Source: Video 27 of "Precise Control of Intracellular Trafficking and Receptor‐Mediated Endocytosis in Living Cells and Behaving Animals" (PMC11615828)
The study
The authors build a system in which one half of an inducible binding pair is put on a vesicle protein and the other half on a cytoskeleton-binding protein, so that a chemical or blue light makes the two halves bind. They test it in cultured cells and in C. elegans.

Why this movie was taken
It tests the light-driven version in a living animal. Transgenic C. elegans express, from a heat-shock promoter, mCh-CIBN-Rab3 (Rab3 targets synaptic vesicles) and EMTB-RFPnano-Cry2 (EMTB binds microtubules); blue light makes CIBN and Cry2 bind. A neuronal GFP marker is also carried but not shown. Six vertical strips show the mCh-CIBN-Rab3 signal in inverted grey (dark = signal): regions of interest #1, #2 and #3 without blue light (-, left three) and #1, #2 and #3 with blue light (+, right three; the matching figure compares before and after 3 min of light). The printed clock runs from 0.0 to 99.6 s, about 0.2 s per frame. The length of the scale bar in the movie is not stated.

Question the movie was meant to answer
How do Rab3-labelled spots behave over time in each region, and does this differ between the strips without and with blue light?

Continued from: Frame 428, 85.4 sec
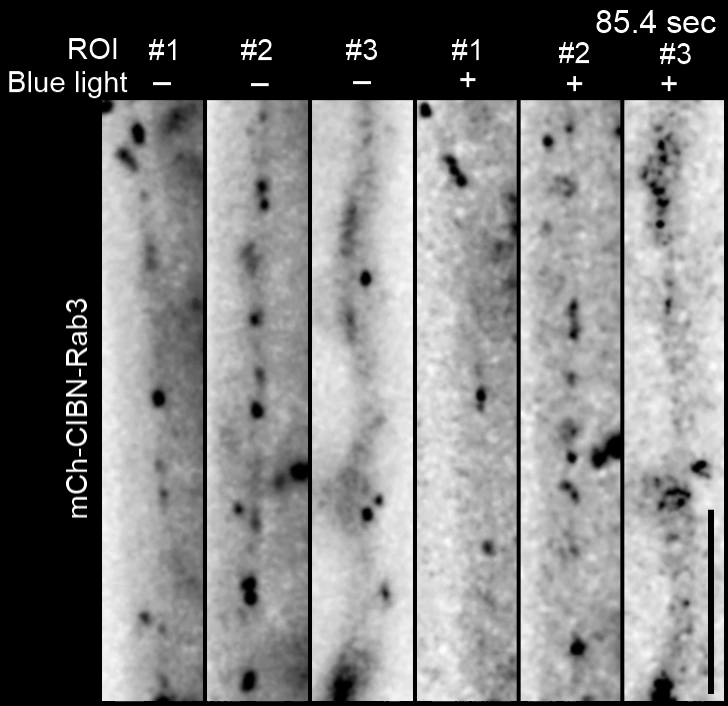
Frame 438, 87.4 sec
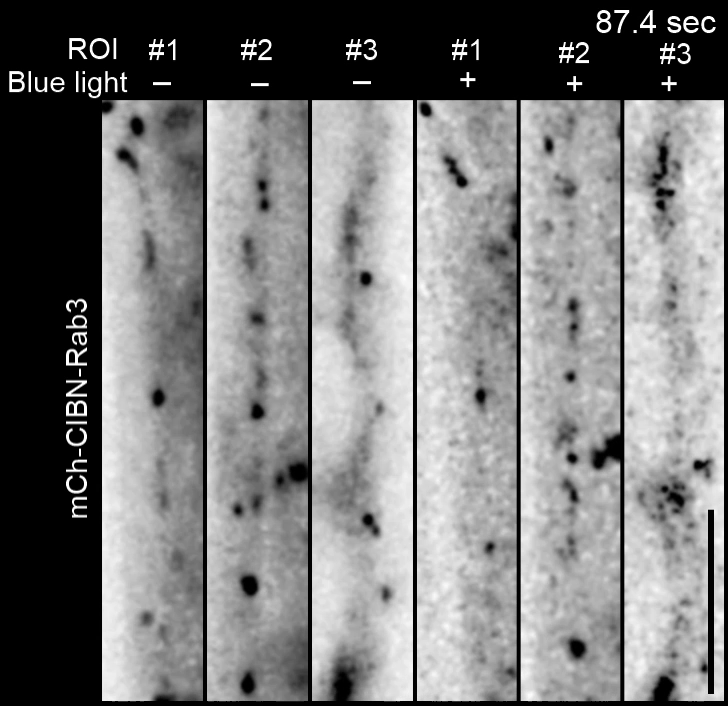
Without light, a Rab3 carrier now appears to pass a parked cluster rather than join it. In region #3, the small carrier closes on the dense spot, overlaps it by about 86.4 s, and a small body then emerges on the far side, continuing the same way. It probably slid past on a neighbouring microtubule, although the overlap hides identities. In region #2, the two large spots that had just touched draw into one compact body by about 87 s. They may be two pools fully overlapping; earlier separations make fusion premature. At about 86.5 s the small carrier in the same region leaves its partner again, this time heading away from the row. The lobe leaving region #1's group keeps creeping outward.

After light, no spot passes a neighbour or makes a comparable run. Region #2's outermost spot continues its inward creep, by less than its own width so far. Region #2's chain, region #1's main spots and region #3's bands stay put, still consistent with tethering of most of the labelled material.

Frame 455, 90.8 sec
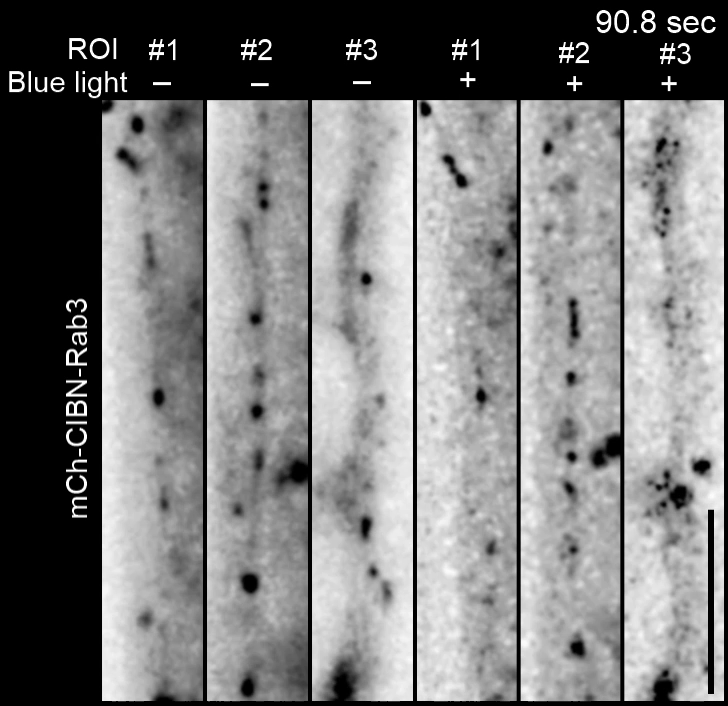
Without light, motors carry small Rab3 carriers in opposite directions relative to their rows of larger clusters. In region #2, the carrier that has left its partner moves away from the large spots, slowly at first and then faster, and covers a little under half the gap to the next dense spot by 90.8 s. Together with its earlier trip to the large spots and back, this suggests that carriers here can use either UNC-104 or dynein. In region #3, the small body beyond the parked spot continues at a nearly even pace and crosses more than half the distance to the next spot. This continued travel strengthens the passing interpretation. On the other side of the parked spot, the outward body slows to a stop. The large spots that met in region #2 stay one compact body.

After light, region #1's rod, region #2's chain and region #3's bands and cluster do not change. Only region #2's outermost spot still creeps inward, far more slowly than the unlit carriers. The absence of runs remains consistent with tethering, with this spot perhaps loosely held or on a shifting microtubule.

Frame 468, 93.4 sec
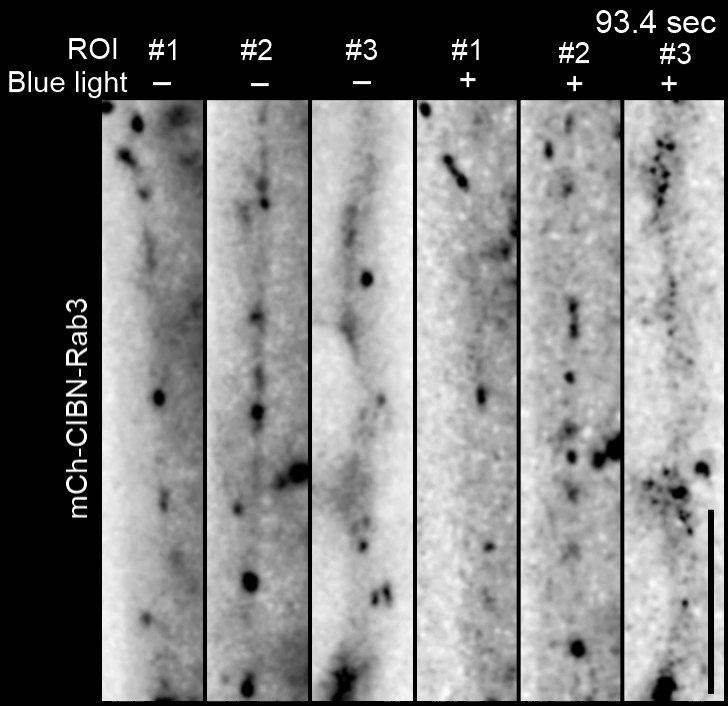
Without light, motors complete two approaches and start new departures. In region #3, the small Rab3 carrier beyond the parked spot draws alongside the next spot by about 92.4 s and, without merging, begins to edge past it, as if on a neighbouring track. Behind it, the long-parked dense spot resolves into two by 91.6 s; one fades in place while the other creeps the same way, so this spot was probably several vesicles, not one fixed pool. In region #2, the travelling carrier reaches the next dense spot, leaving a tail on its near side. In region #1, a small spot leaves the outermost group inward late in the interval, opposite to the earlier outward departure.

After light, region #1's rod, region #2's chain and region #3's bands and larger cluster keep their places and pattern. Region #2's outermost spot nears the end of a slow inward creep of about its own width, the largest lit displacement in this part of the record. Several unlit carriers cross much longer stretches in less time, so tethering of most lit material remains the better explanation.

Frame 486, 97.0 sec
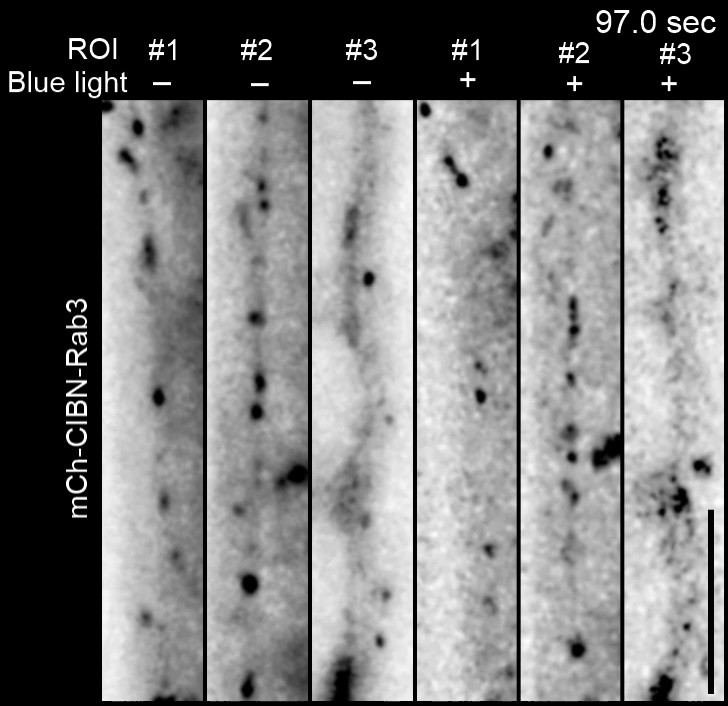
Without light, stops at established sites again prove temporary for Rab3 carriers. In region #3, the newcomer of the side-by-side pair slides past and heads for the dense mass at the end, moving fastest around 94.6–95.8 s and then slowing. The resident stays in place and weakens, so this is selective transport along a process the two share. The spot behind them creeps the same way, then fades, by departure or focus loss. In region #2, the dense spot extends on the side away from the arriving carrier from about 96 s, and by 97.0 s a separate body lies beyond it. That fits passage better than lasting capture, although a weak smear already lay there and the overlap hides identities. In region #1, the small spot that left the group continues inward and enters the elongated smear by about 96 s.

After light, region #1's rod, region #2's chain and region #3's bands are unchanged. The small spot near region #1's middle spot is merely darker than before, in the place it had returned to earlier, so nothing new has arrived. Region #2's outermost spot has stopped creeping. No lit structure makes a run in this interval.

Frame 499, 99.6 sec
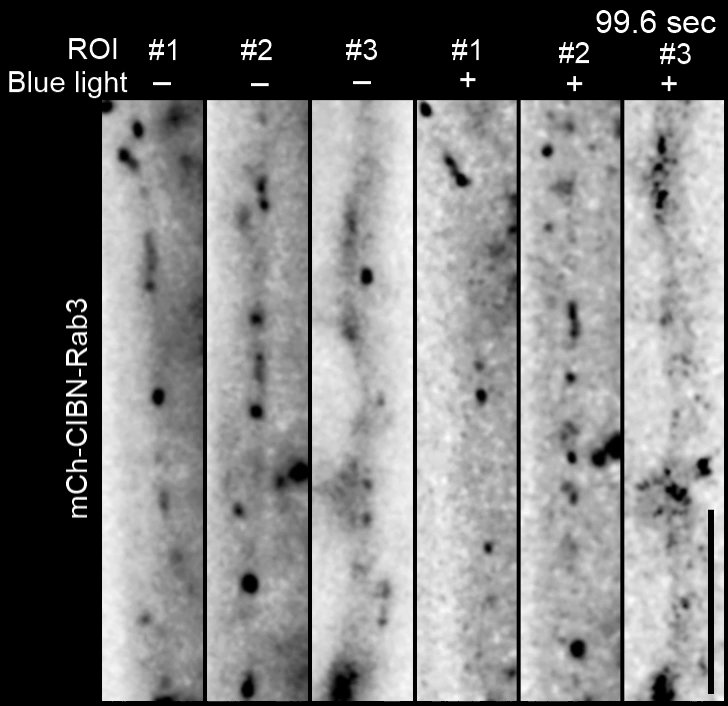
Without light, motors keep redirecting Rab3 carriers to the end of the record. In region #3, the carrier that had passed its side-by-side partner rests until about 98.4 s, then reverses and regains about two-fifths of the gap while dimming, fitting a switch between UNC-104 and dynein. In region #1, a dense body slides inward through an elongated smear and weakens to a small spot at its inner end. In region #2, the carrier that emerged beyond the dense spot moves farther away from it, stretching and weakening as it goes; this continued travel supports passage rather than capture.

After light, the small spot beside region #1's middle spot stays in place. The rod, region #2's chain and region #3's bands are unchanged.

Overall, unlit carriers run, pause, pass one another and reverse, whereas lit structures mostly stay where they are, with slow creep of one spot in region #2 and short shifts in region #1. This supports Cry2-CIBN tethering to microtubules. The lit strips are grainier, so very faint carriers could be missed, and these strips alone cannot exclude a direct effect of light on transport.

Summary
Rab3 marks synaptic-vesicle material, which in C. elegans is known to be carried along axonal microtubules by kinesin-3 UNC-104 and returned by dynein (PMC4199485). Blue light should bind CIBN on Rab3 to Cry2 on EMTB and so tie this cargo to its tracks. Without light, carriers alternated between parking and running. Region #2's outermost spot ran early, then stalled by about 12 s. Region #1's densest lobe swung inward and back (57–65 s), then left outward from 80 s. Region #3's isolated large spot stayed parked until about 53.5 s, ran outward, and stopped near 64 s. Small carriers then converged on, apparently passed and reversed near other spots (67–99.6 s). Two large spots in region #2 came together by 87.4 s and were still one body at the end. Several unlit spots never ran. With light, region #1's rod, region #2's chain and region #3's bands kept place and pattern almost throughout. Region #2's outermost spot crept slowly, and a small spot in region #1 stepped to its neighbour and back. Fine specks in lit region #3 changed at random in every frame and averaged to the same bands, so they are image grain. Near stillness fits tethering.

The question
The movie largely answers it. Without light, some Rab3 spots in every region travel, pause or reverse; with light, almost none do. Changes lasting seconds touch about 5–6% of each unlit strip but under 1% of each lit one. The clearest unlit case is region #3's large spot, in its old place at 35.0 s and far along its process at 69.8 s, with region #2's large spots meeting by 87.4 s. The lit main spots stay within a small fraction of their width, apart from region #2's outermost spot and a brief shift of region #1's rod. Lit images are noisier, so the faintest carriers could be missed. Few regions, parked unlit carriers and no light-only control leave Cry2-CIBN tethering as the probable, unproven cause.

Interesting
1. Unlit carriers touch larger clusters, then leave or emerge beyond them, and region #2's two large spots join from 85–87 s without separating again. Carriers may pass on neighbouring tracks, and clusters may exchange vesicles rather than act as fixed stores. Confidence is high for contact, moderate for passing, low for exchange or fusion. Photoconvertible Rab3, with an active-zone marker, would test this.

2. The lit strips have about two to four times the frame-to-frame noise of the unlit ones, most in region #3. The label may be dimmer after repeated imaging, or the exposure or display scaling may differ. Confidence is high for the noise, low for its cause. Unscaled intensities through light onset, with a no-light repeat recorded second, would separate bleaching from a change in the vesicles.

3. Some lit motion remains: region #2's outermost spot creeps outward, back and then inward by about its own width, and region #1's small spot makes one approach at 48–51 s and returns at 77–79 s. These may carry few tethers, sit on shifting microtubules, or belong to cells with little EMTB-Cry2. Confidence is high for the motion, low for its cause. Imaging EMTB with Rab3, with a binding-dead CIBN and dark recovery, would distinguish these.

